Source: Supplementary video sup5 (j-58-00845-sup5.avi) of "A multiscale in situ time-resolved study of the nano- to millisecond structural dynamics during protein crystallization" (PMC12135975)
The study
The authors follow salt-induced protein crystallization in solution with optical microscopy, dynamic light scattering and neutron methods, comparing salt conditions and protein-salt systems.

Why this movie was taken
It is the microscopy record of one condition, human serum albumin at 75 mg/ml with 4.875 mM LaCl3 in D2O. There are no cells and no fluorescent markers. Single panel, bright-field transmission, 10x objective, in a cavity slide under a cover slip. This is the "highlighted" version: coloured outlines are drawn by the analysis to mark identified crystal boundaries, from which the 2D-projected area is measured; the meaning of individual colours is not stated. The paper says air bubbles lie within the observed area. Images were taken every 30 min and every tenth was analysed, so frames may be about 5 h apart, but this is not stated for the movie. No clock or scale bar is visible in the first and last frames.

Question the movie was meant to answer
When and where do crystals appear in the field, and how does the outlined area of each change with time?

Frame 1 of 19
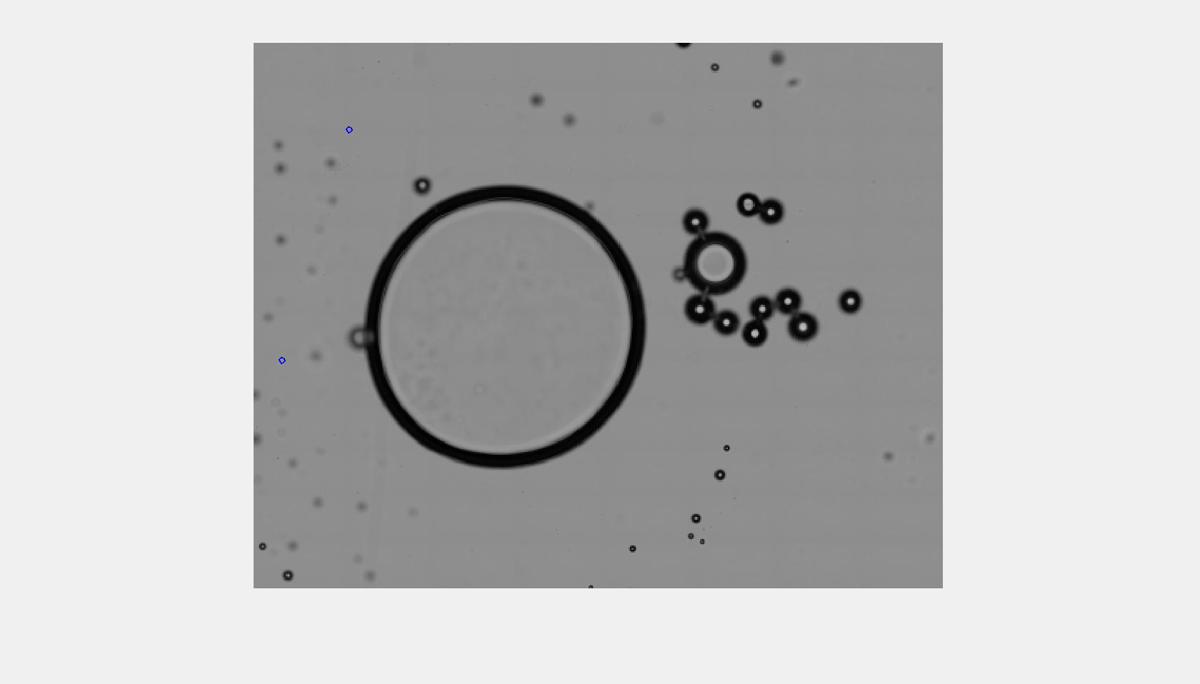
Human serum albumin, the main carrier protein of blood plasma, is here a purified solute being pushed toward a crystal lattice. Each molecule is about 66 kDa and, near neutral pH, carries a net negative charge from its many aspartate and glutamate side chains, so the molecules repel one another and stay dissolved. In related albumin systems, trivalent ions such as La3+ bind these surface carboxylates, neutralise charge and bridge neighbouring molecules. By my estimate there are about four La3+ ions per albumin here, perhaps enough for attraction without immediate wholesale precipitation. Crystals must first nucleate, a rare event, then grow by taking protein from solution; the movie tests when and where that happens and how fast projected area rises.

At present the protein appears still dissolved: the medium is clear and even, with no faceted crystal and no resolvable dense phase. The large ring and the smaller dark-rimmed circles are most likely air bubbles, whose strong refraction mimics objects. The analysis already outlines two tiny spots to one side of the large bubble, but they are too small to show facets, so they could be early crystals or false detections. Blurred specks nearby may be out-of-focus particles or bubbles. Nuclei below optical resolution cannot be excluded.

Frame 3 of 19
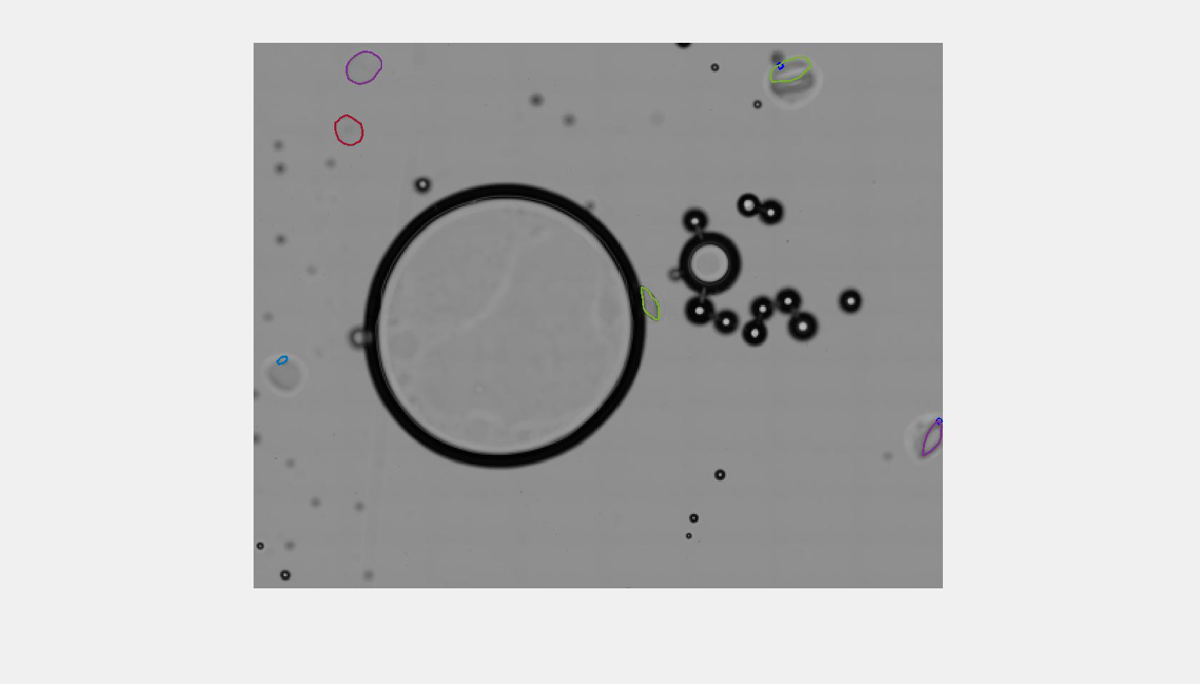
Albumin is now leaving solution and building crystals at several separate sites, so growth is under way while nucleation continues. Beside the large bubble a body absent from the first frame lengthens by roughly three-quarters over the last step, its sharp, tapered outline suggesting a crystal rather than a liquid droplet. Haloed, less defined bodies, probably crystals out of focus, enlarge near the upper and side edges. Those at upper right and at the right edge lie where the first frame held faint specks, and the lower upper-left body lies on one of the two spots outlined then, so some nuclei had already formed. At left, a second, smaller crystal begins over the edge of a haloed one. Growth presumably continues because La3+ neutralises albumin enough for arriving molecules to dock; in albumin crystals grown with the related ion Y3+, most lattice contacts are directly between proteins (PMC10698144), so ion bridges need not form most bonds. The bubble surface may have helped one nucleus, but other bodies arise away from it, so it is not required.

The outlines cover only parts of some bodies and, at upper left, enclose almost no contrast, as thin crystals would show, so area is uncertain. Several tiny dark-rimmed circles vanish, as dissolving gas bubbles would.

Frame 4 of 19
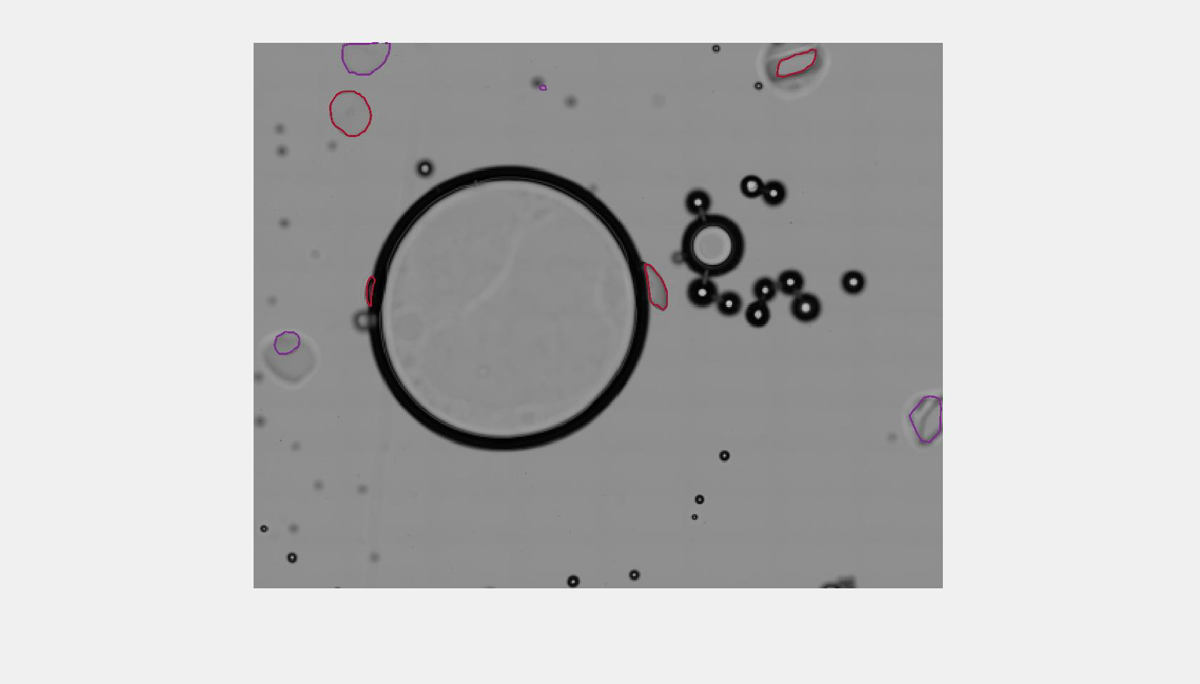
Albumin is enlarging the crystals that already exist and still starting a few new ones, so the solution remains supersaturated. The crystal beside the large bubble lengthens by about two-fifths. Its outer side advances into open solution, while its inner side abuts and follows the bubble's rim, probably because gas supplies no protein there, though the dark rim could also hide part of it. A new dark-edged sliver bulges from the bubble's far rim and is probably a young crystal, whereas a dot outlined beside the upper speck is still too small to judge. The haloed bodies at left and upper right also expand, the latter showing a straight-sided slab inside, which strengthens the crystal reading.

The two nearly contrastless upper-left bodies keep widening at the same sites. In the half-hourly images of the same field, without outlines, the lower one has a fine, sharp rim, so it is probably a thin crystal close to focus rather than a blurred one. Area remains unreliable: the field has shifted, cropping the uppermost outline and bringing in objects at the lower edge that need not be new. Part of the right-edge body's apparent gain is simply a fuller outline.

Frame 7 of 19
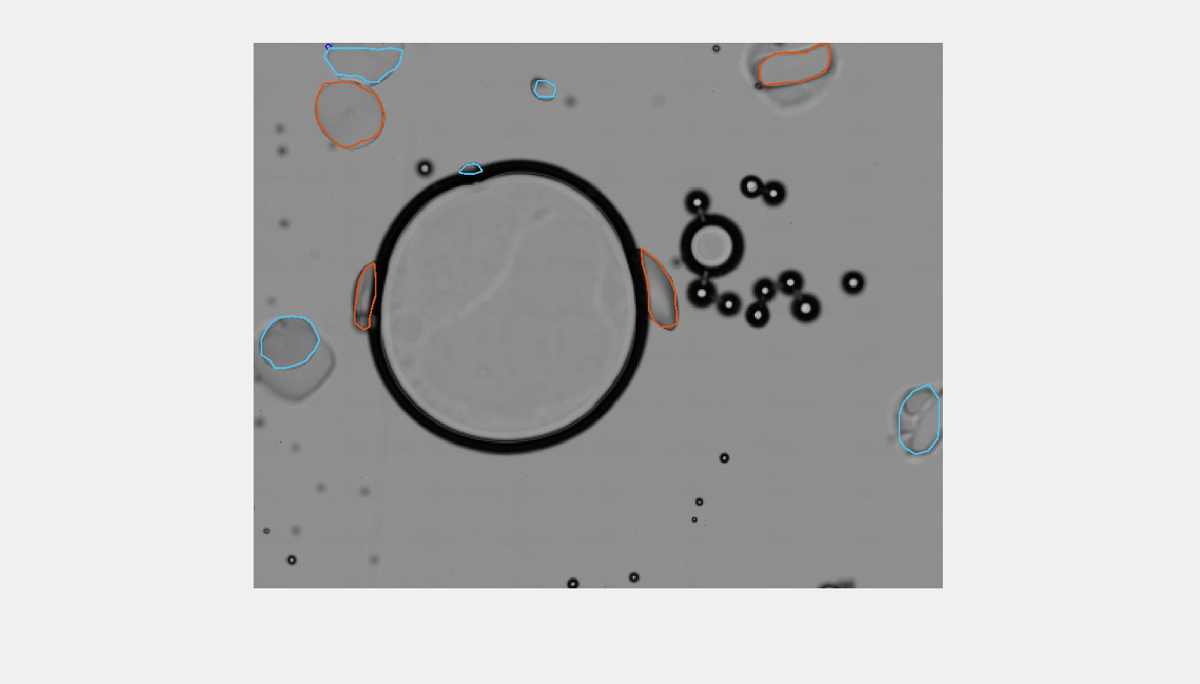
Albumin keeps joining existing crystals, and the youngest ones become recognisable: the sliver on the far rim of the large bubble is now an elongated body, and the dot beside the upper speck has grown a rounded edge of its own. A third small body also emerges on the bubble's upper rim. That strengthens the case that the gas-liquid surface helps nucleation, perhaps by concentrating or reshaping albumin; bovine albumin changes conformation when adsorbed at an air-water surface (PMC10137346). Crystals still grow away from the bubble, however.

The bubble becomes slightly taller than wide and its projected area rises by about 4%, whereas it was nearly steady earlier. It is therefore expanding, by taking up gas or because liquid is being lost around it, while the crystals probably hold back its flanks. The lower upper-left body's edge is now visible outside its outline, supporting a thin crystal. Its width and the length of the crystal opposite the sliver gain most in the first step and less afterward, perhaps because dissolved protein is being depleted. At left, the outline follows the smaller of two overlapping crystals and leaves out much of the larger, so the area is underestimated.

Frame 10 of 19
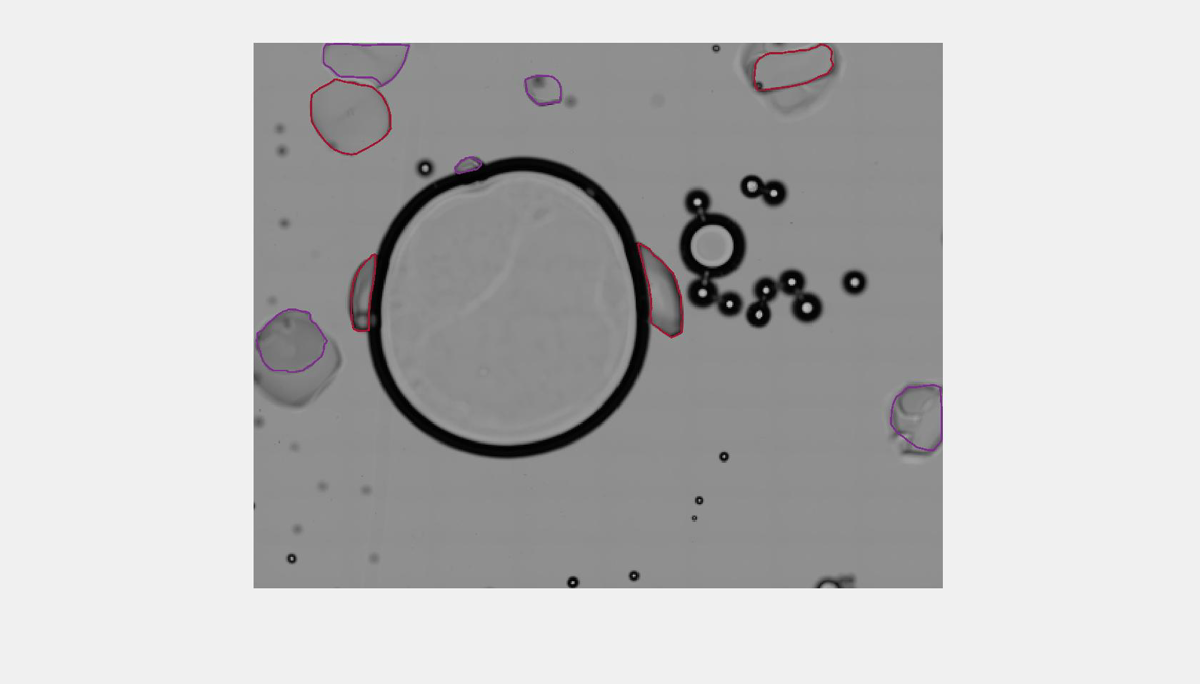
Albumin continues to feed existing crystals, and no clear new site appears in open solution, so nucleation now seems to have given way largely to growth. The small crystal near the upper speck widens by about two-fifths, whereas the larger upper-left body, now more angular, widens by about a seventh. Yet both gain similar absolute widths, as expected if molecules join their faces at comparable rates from a shared supersaturation, rather than each crystal being limited by its own locally depleted zone.

The crystal beside the large bubble lengthens by only about a seventh over three steps, against two-fifths in one step earlier. Albumin or La3+ in solution is therefore probably running down overall, though slower attachment at impure faces is also possible. The three rim crystals keep enlarging, and the bubble's inner margin is now notched beneath the upper one, which suggests that the growing solid indents the gas surface even as the bubble lengthens. Outlines still miss much of the left and upper-right bodies, so their total areas remain underestimated.

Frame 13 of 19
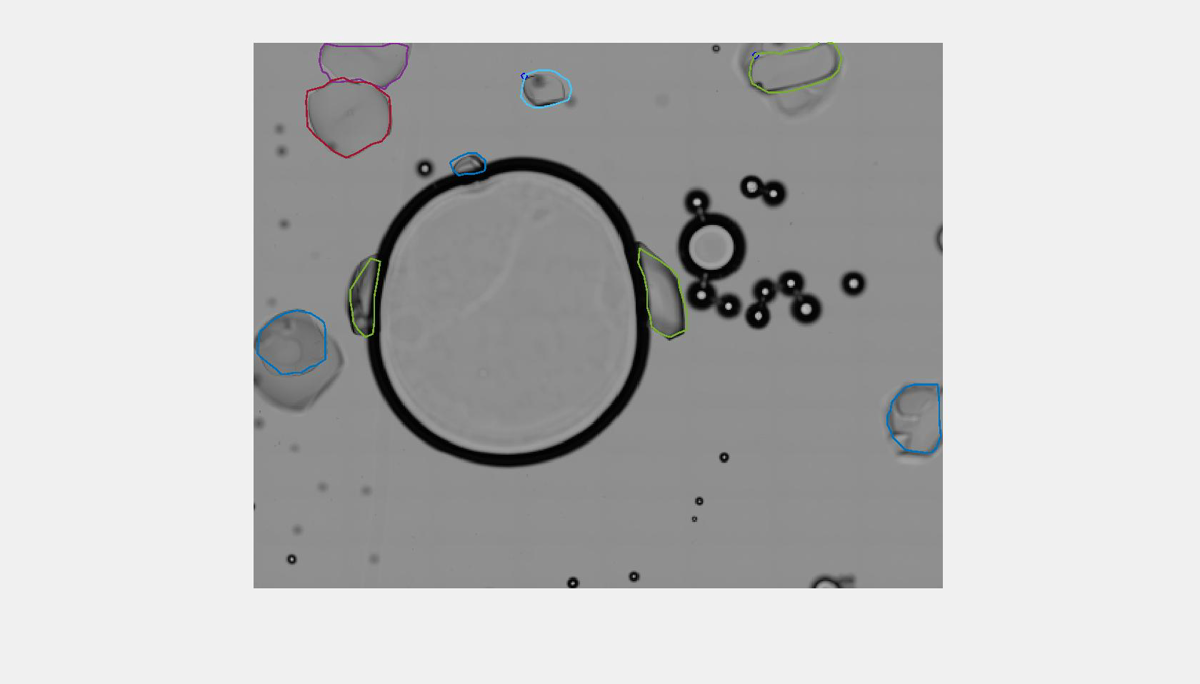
Albumin is still joining the existing crystals, but slowly. The angular upper-left crystal widens by only about 4% over these three steps, against roughly a seventh over the previous three, and the crystals flanking the large bubble barely lengthen. This fits supersaturation running down toward solubility, with fewer net attachments at each face, although impurity-poisoned faces could look the same. The small crystal on the bubble's upper rim still widens by about a tenth. The apparent jump at the upper speck is partly false, because its outline reaches out to a neighbouring dark spot.

The crystal on the bubble's left flank becomes crossed by dark internal lines while its outline hardly changes. In the half-hourly images of the same field these arise suddenly, which suggests cracks rather than slowly built growth steps.

The large bubble lengthens steadily away from its upper-rim crystal, while its width between the two side crystals stays nearly constant. The crystals probably hold its flanks while the expanding gas pushes out the free surface.

A dark-edged body appears at the field's right margin, but it is cut off and could be a bubble, so it is not evidence of new nucleation.

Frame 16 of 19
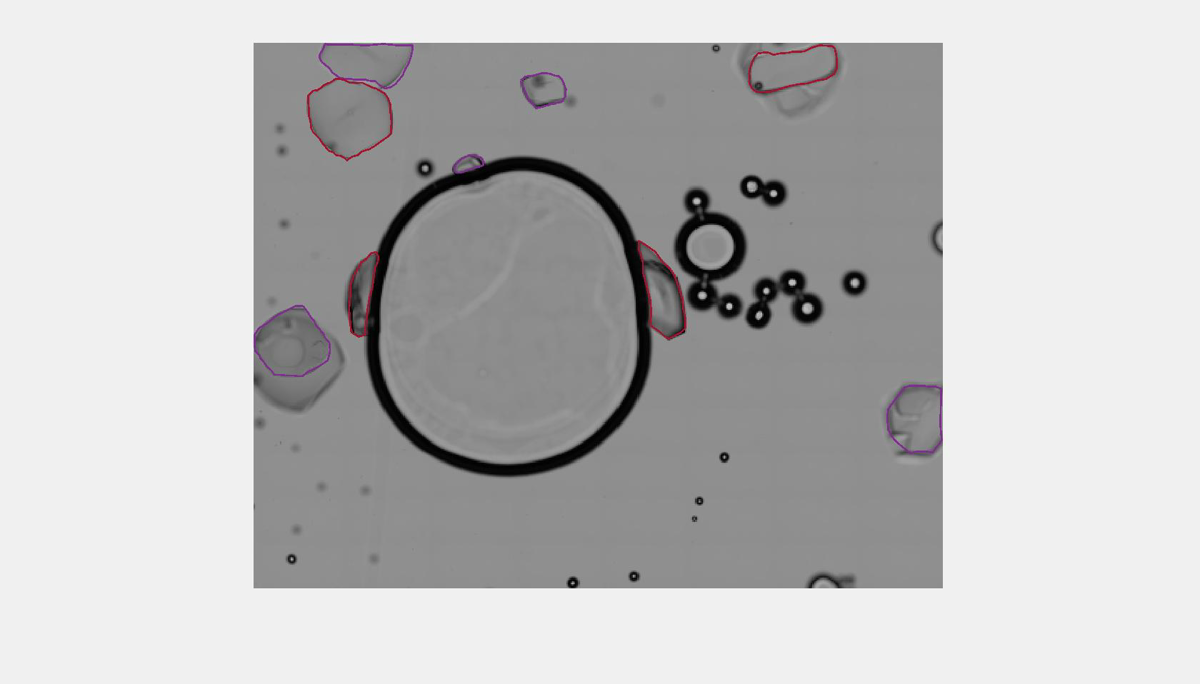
Albumin has nearly stopped adding to the crystals' projected area, so the system appears close to a plateau. The angular upper-left crystal keeps its shape and widens by at most 2%, and the crystals flanking the large bubble gain almost nothing at their ends. Attachment and detachment are probably near balance as dissolved albumin approaches solubility, though poisoned faces could also stall. Growth in thickness would escape this projection. No new crystal appears in open solution, and the crystals at the upper speck and on the upper rim are not dissolving, as their outlines merely alternate between tight and loose fits.

The main event is inside the crystals. The right-flank crystal gains a dark, ragged internal band, which in the half-hourly images of the same field appears complete between two successive images. That speed suits a crack far better than a new growth step. Fine irregular lines also appear in the smaller left crystal, so cracking is not confined to bubble contact.

The large bubble still lengthens away from its upper-rim crystal, and its medium-sized neighbour also expands slightly. With nearby small bubbles not shrinking, gas entering from solution, or loss of liquid under the cover slip, is more likely than transfer between bubbles. The right-margin body now shows a clearer curved rim, favouring a bubble.

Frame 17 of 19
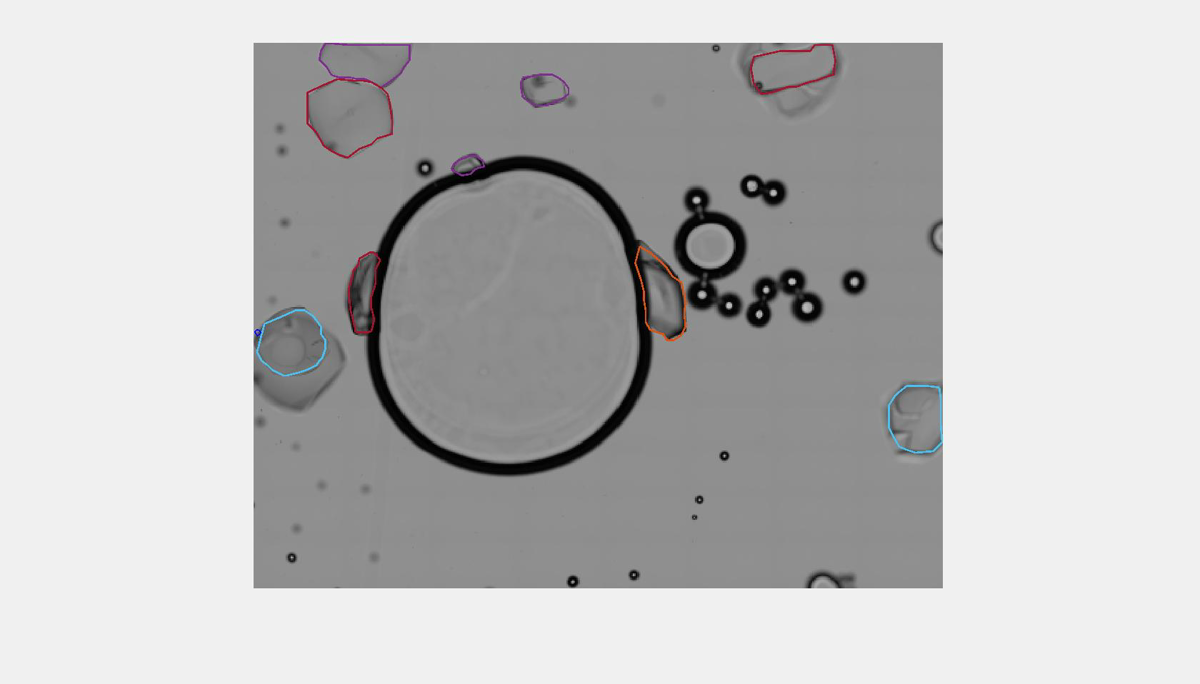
Albumin adds no measurable projected area over this step, which extends the plateau: every crystal keeps its position, facets and size, and none appears in open solution. The crystals neither grow nor dissolve, as expected if the remaining dissolved protein is close to equilibrium with the lattice. Stalled, impurity-covered faces remain possible, because a single projection cannot tell balanced exchange from no exchange.

The crystal on the large bubble's right flank has not lost its tip. The body still reaches the rim, but its new outline cuts across the upper end, so a drop in measured area there would be false. Its internal dark band persists in the same place, as a crack would and a passing refraction would not, and the irregular line in the smaller left crystal also remains. The tiny new outline at the left margin encloses no clear crystal and is probably a false detection.

The large bubble shows no resolvable lengthening this time, so its expansion, if continuing, is too slow to see in one step.

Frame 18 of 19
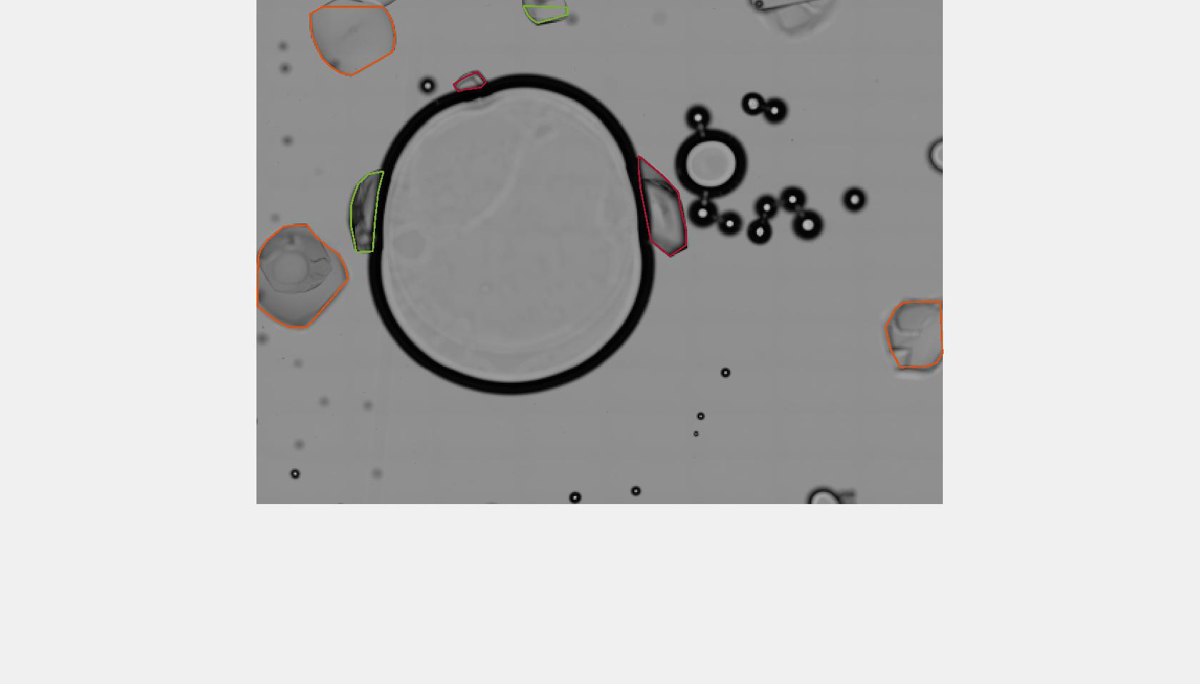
Albumin still adds no detectable projected area, so the plateau holds: the angular upper-left crystal, both crystals flanking the large bubble and the body at the right margin keep their size and facets, and no new crystal appears in open solution. Net attachment is probably close to zero, although the movie still cannot separate equilibrium with the remaining dissolved protein from stalled faces. The lattice is not inert, however: the irregular line in the smaller left crystal is longer and darker, as a crack that is still spreading would be.

The left body's outlined area roughly doubles without growth, because the outline now follows the larger angular crystal as well as the smaller one overlapping it. This recovers area missed since early in the movie, but counts the pair as one. The right-flank crystal's outline again reaches its upper tip, confirming that the tip was never lost, and the tiny left-margin outline has vanished, as expected of a false detection.

A shifted, cropped field cuts through the upper crystals, so their lost area is not dissolution. The bubbles show no change clearly larger than the measurement scatter.

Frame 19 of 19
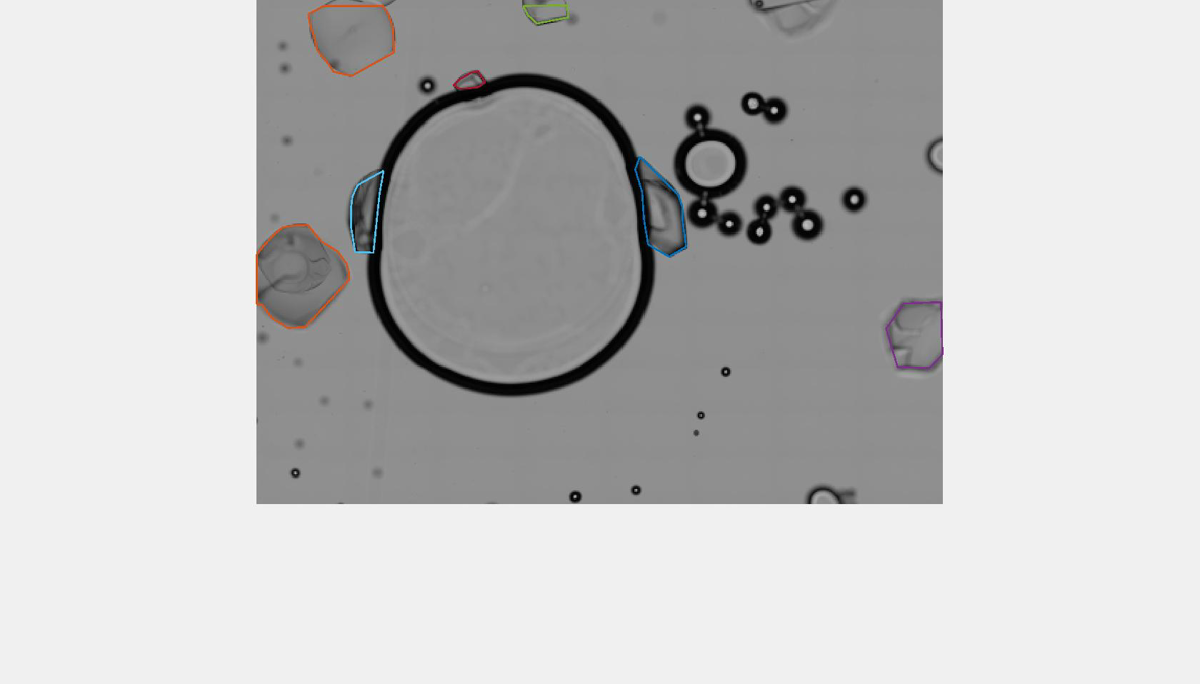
Albumin ends the movie on its plateau: no crystal gains or loses measurable projected area, and none appears in open solution. The faceted crystals flanking the large bubble keep their ends and contact with its rim, and their changed outlines add no real growth. The upper-left crystal's flat top is only the field border cutting through it.

The crystals keep fracturing instead. A dark curved streak now runs into the left pair, and the right-flank crystal gains a second, looped internal line below its older band. In the half-hourly images of the same field each appears between two successive images and then stays, so cracks from strain in the hydrated lattice are more likely than a focus change. The large bubble shows no resolvable change in this step.

Overall, albumin nucleated at scattered sites during the early part of the movie, both at the gas surface and away from it, then fed those crystals at a falling rate. Protein or La3+ depletion toward solubility explains this best, although poisoned faces remain possible without a measurement of dissolved albumin.

